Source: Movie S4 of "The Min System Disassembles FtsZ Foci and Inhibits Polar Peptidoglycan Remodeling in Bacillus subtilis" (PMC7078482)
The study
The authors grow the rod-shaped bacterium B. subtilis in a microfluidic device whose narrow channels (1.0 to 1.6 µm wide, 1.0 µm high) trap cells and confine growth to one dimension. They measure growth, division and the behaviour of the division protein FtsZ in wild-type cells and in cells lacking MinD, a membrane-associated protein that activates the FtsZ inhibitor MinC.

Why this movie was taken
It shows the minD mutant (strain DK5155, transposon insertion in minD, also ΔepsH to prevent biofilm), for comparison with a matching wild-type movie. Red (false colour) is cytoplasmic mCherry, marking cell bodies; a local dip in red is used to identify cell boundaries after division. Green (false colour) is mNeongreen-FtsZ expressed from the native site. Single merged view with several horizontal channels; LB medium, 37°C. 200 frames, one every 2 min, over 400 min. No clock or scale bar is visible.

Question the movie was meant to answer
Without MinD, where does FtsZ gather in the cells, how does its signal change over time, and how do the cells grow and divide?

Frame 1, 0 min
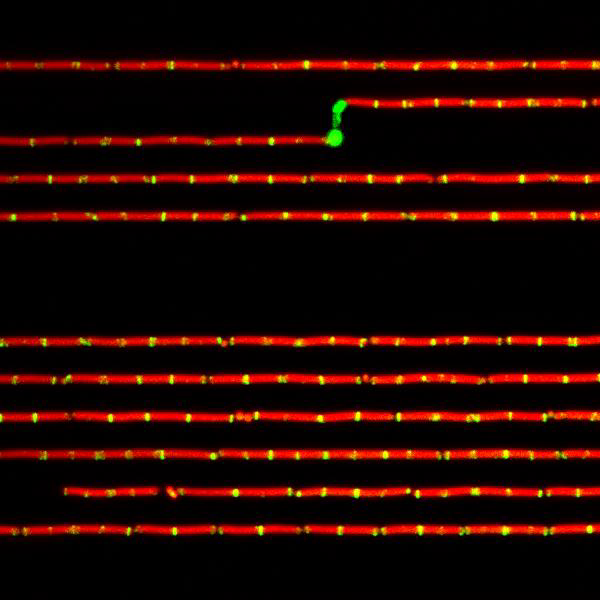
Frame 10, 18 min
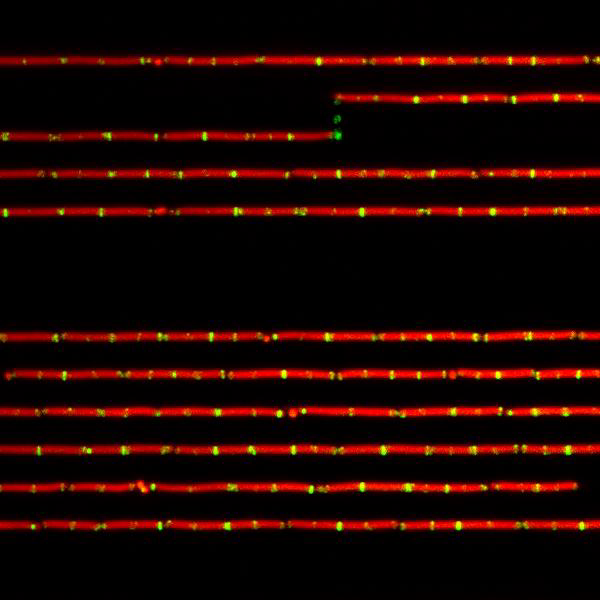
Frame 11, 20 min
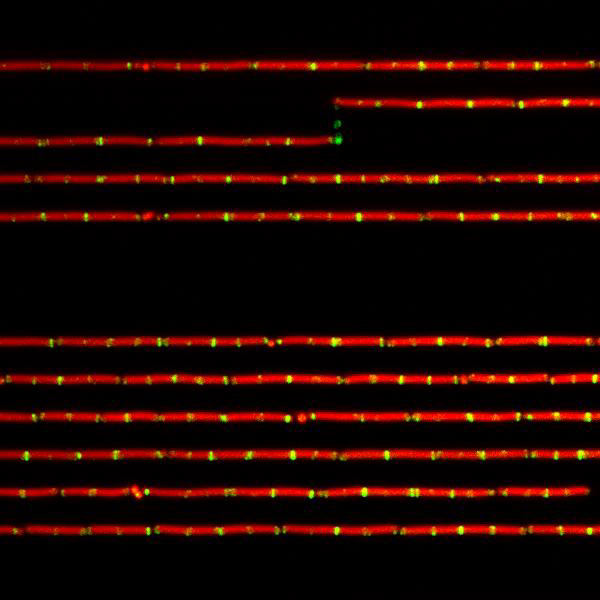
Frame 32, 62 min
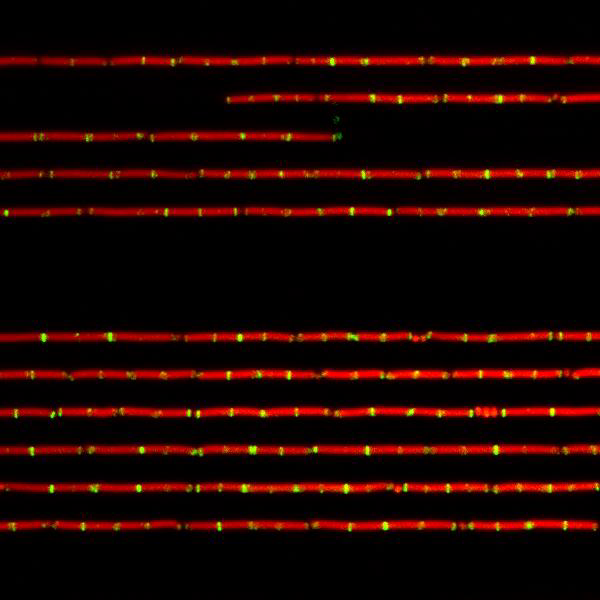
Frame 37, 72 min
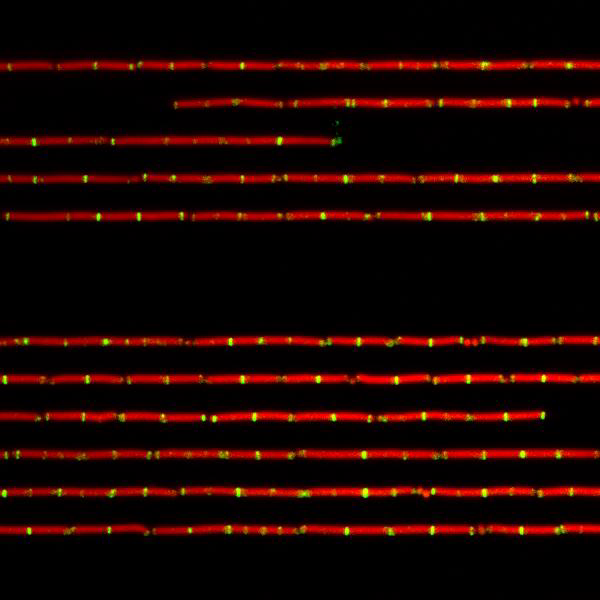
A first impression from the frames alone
Minicells become brighter in mCherry after they form, instead of keeping the brightness of the parent cell. Frames: new small bodies start dim or near long-cell brightness and end as the brightest objects. Three followed in the notes reached about 1.7-1.9 times long-cell brightness in 40-50 min. Known: a stable protein in a non-growing, chromosome-free body should hold steady, while growing cells dilute theirs. Inference: something adds signal after closure, such as slow mCherry maturation, continued translation of trapped mRNA, or loss of volume. A minicell could then act as a maturation clock in which brightness reports age. Blur of the smallest bodies could fake part of the rise.

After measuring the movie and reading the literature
Minicells keep gaining red fluorescence after sealing off
When bacteria lacking MinD pinch off tiny minicells, the red fluorescence of nearly every minicell followed (56 of 57) kept rising after it sealed off, and those still followed at 40 minutes had gained about 1.6-fold; slow maturation of red protein already inside is the likeliest but untested cause.

What would settle the cause, a translation block, a fast-maturing reporter and a volume marker, cannot be done on these files. The brightening itself is seen; its cause is inferred.

Bacillus subtilis without MinD divides near its poles and sheds minicells. I followed 61 small bodies in one field. Of the 57 that began dim, total mCherry rose in 56 and fell in one. Most ended only modestly brighter than neighbouring long cells: 46 of 57 above 1.1x, 13 above 1.5x, 7 above 1.7x. Counting from clear separation, total signal grew 1.63-fold by 40 min (n=28) and 2.01-fold by 100 min (n=6). Long tracks level off, but four of six fits come from one channel. Simulated blur explains a rise to about 1x, not beyond; width is unchanged, so shrinkage is not the main cause.

The independent minD strain in Movie S6 agrees (23 of 31 tracks rise; five already bright bodies stay flat), and wild-type Movie S1 yields no such body. Wild-type S5 is a weaker control, with 52% of 21 tracks rising slightly. S3 is the same field and not a repeat.

The best explanation is that closure stops dilution by growth while inherited immature mCherry goes on becoming fluorescent. Published E. coli maturation times of 52-91 min predict 1.8- to 2.1-fold at 100 min, as seen. Three results go against maturation alone. It predicts 1.49-1.57 at 40 min, below the 1.63 measured. Minicells gain at 0.0137 per min (CI 0.0126-0.0164), below the 0.0175 growth rate of long cells. Of two long cells that brightened, only one grew slowly. Some translation after closure, or some minicell growth (boundary spacing widens 28%), is probably also involved.

The authors use mCherry to find boundaries. Fig 1B plots one minD profile with a small off-scale red peak beside dimmer ones, and Fig 8 shows bright and dim minicells; neither caption, nor the passages I read, remarks on it. Fig 7 and Figs S1-S3 were not opened. The nearest paper I opened, PMC3796512, shows the same late mCherry gain after translation block in E. coli bulk culture. What remains new is the single-minicell time course. A Lactiplantibacillus study found minicells no brighter than parents, but with a plasmid template and no time course.

This is a real, ordinary effect in a new setting. It warns that red brightness in minicells reflects age, but only roughly: values at 40 and 60 min overlap.

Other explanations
Continued translation from trapped mRNA: not separable; 20% as the larger share, and needed in part by the 40-min shortfall. || Minicell growth with normal synthesis: spacing rises 28-36%, which may be pole rounding or true growth; it adds to total but cannot lift brightness above neighbours; 10% as the larger share of the total rise. || Volume loss: total rises and transverse width is unchanged (ratio 1.005); under 5% as main cause. || Blur or focus: explains the part below about 1x only. || Drift, gradient, rescaling: local normalisation keeps the rise while long cells dim; S3/S4 scaling linear below saturation; under 3%. || Altered mCherry brightness from a changed interior, as suggested for spores: not excluded, about 10%. || Imaging-induced adaptation: the paper mentions adaptation to illumination; tracks starting throughout the movie rise, so unlikely.

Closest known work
Nearest opened paper: PMC3796512: mCherry keeps gaining signal after translation is blocked in E. coli, sigmoidal, 52-91 min; same kinetics, but bulk and drug-blocked. Left as new here: a single-minicell time course without drug. || PMC7078482 (source, opened): bright small bodies visible in Figs 1B and 8, not discussed in passages read. || PMC12420954 (opened): L. plantarum minD minicells with plasmid mCherry have the same OD-normalised fluorescence as parents, which does not support a general brightening; plasmid present and no time course. || PMC6147132 (opened): E. coli minicells, wall and aggregates, no cytoplasmic reporter gain in passages read. || PMC2994887 (opened): mCherry brightness changes with sporulation stage in B. subtilis. || PMC8938947 (abstract only): slow maturation lowers brightness in fast-dividing cells.

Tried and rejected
First flow-field and cross-movie scripts returned nothing and were rerun (then 24, 25). Volume loss, blur, drift and rescaling tested and rejected as main causes. Parameter-free rate match: near but outside the interval, so withdrawn as a match. Slow long cells: mixed, one of two against. Precise age clock: spread too broad. mNeongreen-FtsZ not measured as a fast reporter because it forms rings and its display looks thresholded. Literature searches found no minicell brightening time course, which cannot prove absence.

